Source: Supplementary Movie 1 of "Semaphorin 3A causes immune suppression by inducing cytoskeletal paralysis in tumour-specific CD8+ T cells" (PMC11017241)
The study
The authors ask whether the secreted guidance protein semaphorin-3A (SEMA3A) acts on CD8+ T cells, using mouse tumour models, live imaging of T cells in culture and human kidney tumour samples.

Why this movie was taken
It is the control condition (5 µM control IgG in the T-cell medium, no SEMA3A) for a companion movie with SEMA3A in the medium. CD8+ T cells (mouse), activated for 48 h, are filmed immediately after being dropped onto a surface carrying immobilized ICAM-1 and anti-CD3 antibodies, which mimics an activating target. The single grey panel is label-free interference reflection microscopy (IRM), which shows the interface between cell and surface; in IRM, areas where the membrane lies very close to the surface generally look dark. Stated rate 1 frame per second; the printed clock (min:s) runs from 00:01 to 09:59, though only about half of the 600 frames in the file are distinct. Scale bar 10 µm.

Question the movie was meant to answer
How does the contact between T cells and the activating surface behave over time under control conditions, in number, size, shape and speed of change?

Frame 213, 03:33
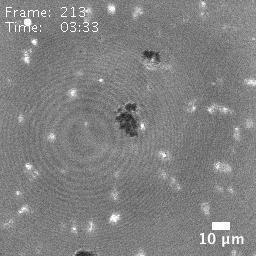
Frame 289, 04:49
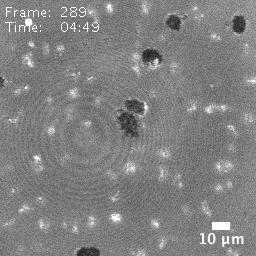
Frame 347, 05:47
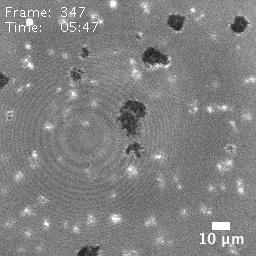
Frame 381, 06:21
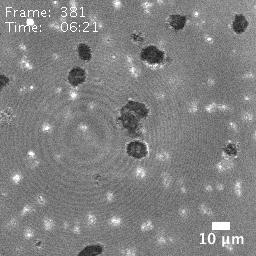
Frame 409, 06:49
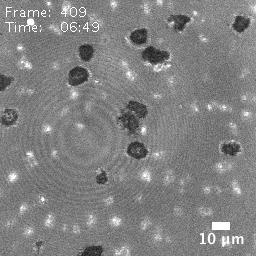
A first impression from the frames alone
Converting cells often seem to start from dim or speckled undersides, while several long-lived bright faces never convert. Frames show several new contacts (first ragged contact by frame 171, the cell beside the original pair by 325, the speckled cell beside the ragged contact by 376, the later largest cell by 381) emerging from faint mixed specks with no prominent bright face shortly before. Several of the brightest faces stay for many minutes without darkening. Inference: there may be two populations, cells that commit soon after real contact and cells held off the surface that do not respond. That would change the notes' reading that the same cells wait for minutes and then cross a threshold. Sheet sampling of about 17 s makes each assignment tentative.

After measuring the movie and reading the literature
Sticking T cells start faint, rarely bright
In this film 12 of 13 traced T-cell contacts had no bright underside at their site 30 seconds before they formed, while many bright undersides stayed for minutes without gripping; why they differ was not tested.

When activated CD8+ T cells settle on an anti-CD3/ICAM-1 surface, IRM shows some as bright spots and others as dark, attached footprints. The first reader suspected that new footprints do not come from long-lived bright spots. As a description of this film that largely holds. As an account of two kinds of cell it is not shown.

What cannot be tested comes first: one grey channel says nothing about viability, signalling or absolute membrane height, and the film stops at 10 min.

I found new dark contacts by segmentation at full frame rate, added two by eye, and traced 13 backwards. Compared with faces drawn at the same moments with the same window, bright sites were 0 of 13 at 90, 60 and 45 s before onset and 1 of 13 at 30 s, where about 7 were expected; the result survives dropping sites with no detectable face. At 30 s, 10 of 13 sites carried a weak signal against about a fifth of random sites. Most then showed flickering specks before the dark core. In the SEMA3A movie 0 of 5 contacts started bright, which agrees but is weak.

Of 33 of the brightest tracks, 23 were still there at the end. Ten ended sooner; none clearly became its own contact, though one faded ambiguously beside a spreading neighbour. Most long-lived bright faces drift about 2 um per 100 s, so they are probably not firmly attached.

Several measurements cut against a strong reading. Contact p had a bright arc beside it. Near contact l a moderately bright face faded just before speckles rose a few pixels away, so brightness may be a passing state. Faint presence for a minute or more was not clearly commoner at onset sites than at random ones in this movie (8 of 13 against 38%). By eye, cells such as i and, in the SEMA3A movie, q and r hover faintly for two to three minutes, so waiting followed by spreading is not overturned, and quick commitment is not established.

The paper measures area and spreading speed after contact; Figs 3a-c, 4, 5 and Supplementary Fig. 5 do not analyse bright faces. The nearest work, PMC4657482, reports hovering cells, brief tentative contacts, a two-minute lag and a fraction that never makes contact. TIRF work links the tentative stage to microvilli. What remains new is only the brightness comparison, on 18 contacts in two movies. A viability dye, calcium imaging and longer filming would settle whether brightness marks a cell type or a stage.

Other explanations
1. Two fixed populations, bright faces being dead, poorly adhesive or debris (about 15% as main cause). For: 23 of 33 persist to the end, most drift. Against: no marker; only 10 of 33 end within the film; contact l may come from a fading bright face.
2. Optical sequence: every descending cell loses brightness on the way to dark (about 50% as a contributor). For: interference contrast must pass through zero; l fades before darkening. Against as the full story: sites already dim at -90 to -45 s (0 of 13). But a cell arriving by drift would also leave its later site dim, so this does not exclude it.
3. New landings at random sites (about 10%). Against: 10 of 13 sites carry a weak signal at -30 s against 21% of random sites. For: sites resemble random ones before -60 s, and e, k, m show little until 30-60 s.
4. Display, focus or compression artefact (<5%): mean grey stable at about 129, registration stable, same measurement finds visible contacts.
5. Selection: onsets p and m were added by eye, and window size matters little but tracking of faint faces is broken.

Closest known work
Nearest: PMC4657482 (opened). Jurkat T cells on pMHC, IRM at 1 image/s for 10 min: ringed spheres in Brownian motion at a minimum of 40-70 nm; 26-81% stop and form contacts; transient contacts of about 6 s precede spreading in about 63%; lag about 2 min; all-or-none spreading. Same: hovering, tentative contact, lag, non-spreading fraction. Left as new: only the comparison of prior IRM brightness between converting sites and other faces (18 contacts, two movies), in mouse CD8+ cells on anti-CD3/ICAM-1.
PMC7922487 (opened): same assay with CD8; fraction spreading did not correlate with lag. No bright-face test in passages read.
PMC4361759 (opened): TIRF, primary T cells; spreading after 30-40 transient spots over about 1 min. Matches the speckled stage; other method.
PMC10036606 (opened): microvilli breach a glycocalyx barrier; disabling them lowers the fraction making close contacts. Supports a held-off state; not this measurement.

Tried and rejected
Automated dwell: 8 of 13 sites >=60 s against 38% of random sites, 7 of 13 >=100 s against 30%: not clearly above chance, so no dwell claim is made for the group. In Movie 2, 3 of 5 >=60 s against 14%, 2 of 5 >=100 s against 10%, too few. Temporal speckle activity rises at converting sites (3.9 to 8.8) but bright faces score about 8, so it does not separate the groups. Track fates alone: faint tracks break; 139,148 moved 39 px and cannot be joined safely to contact f. Repeated frames: none pixel-identical outside the clock.

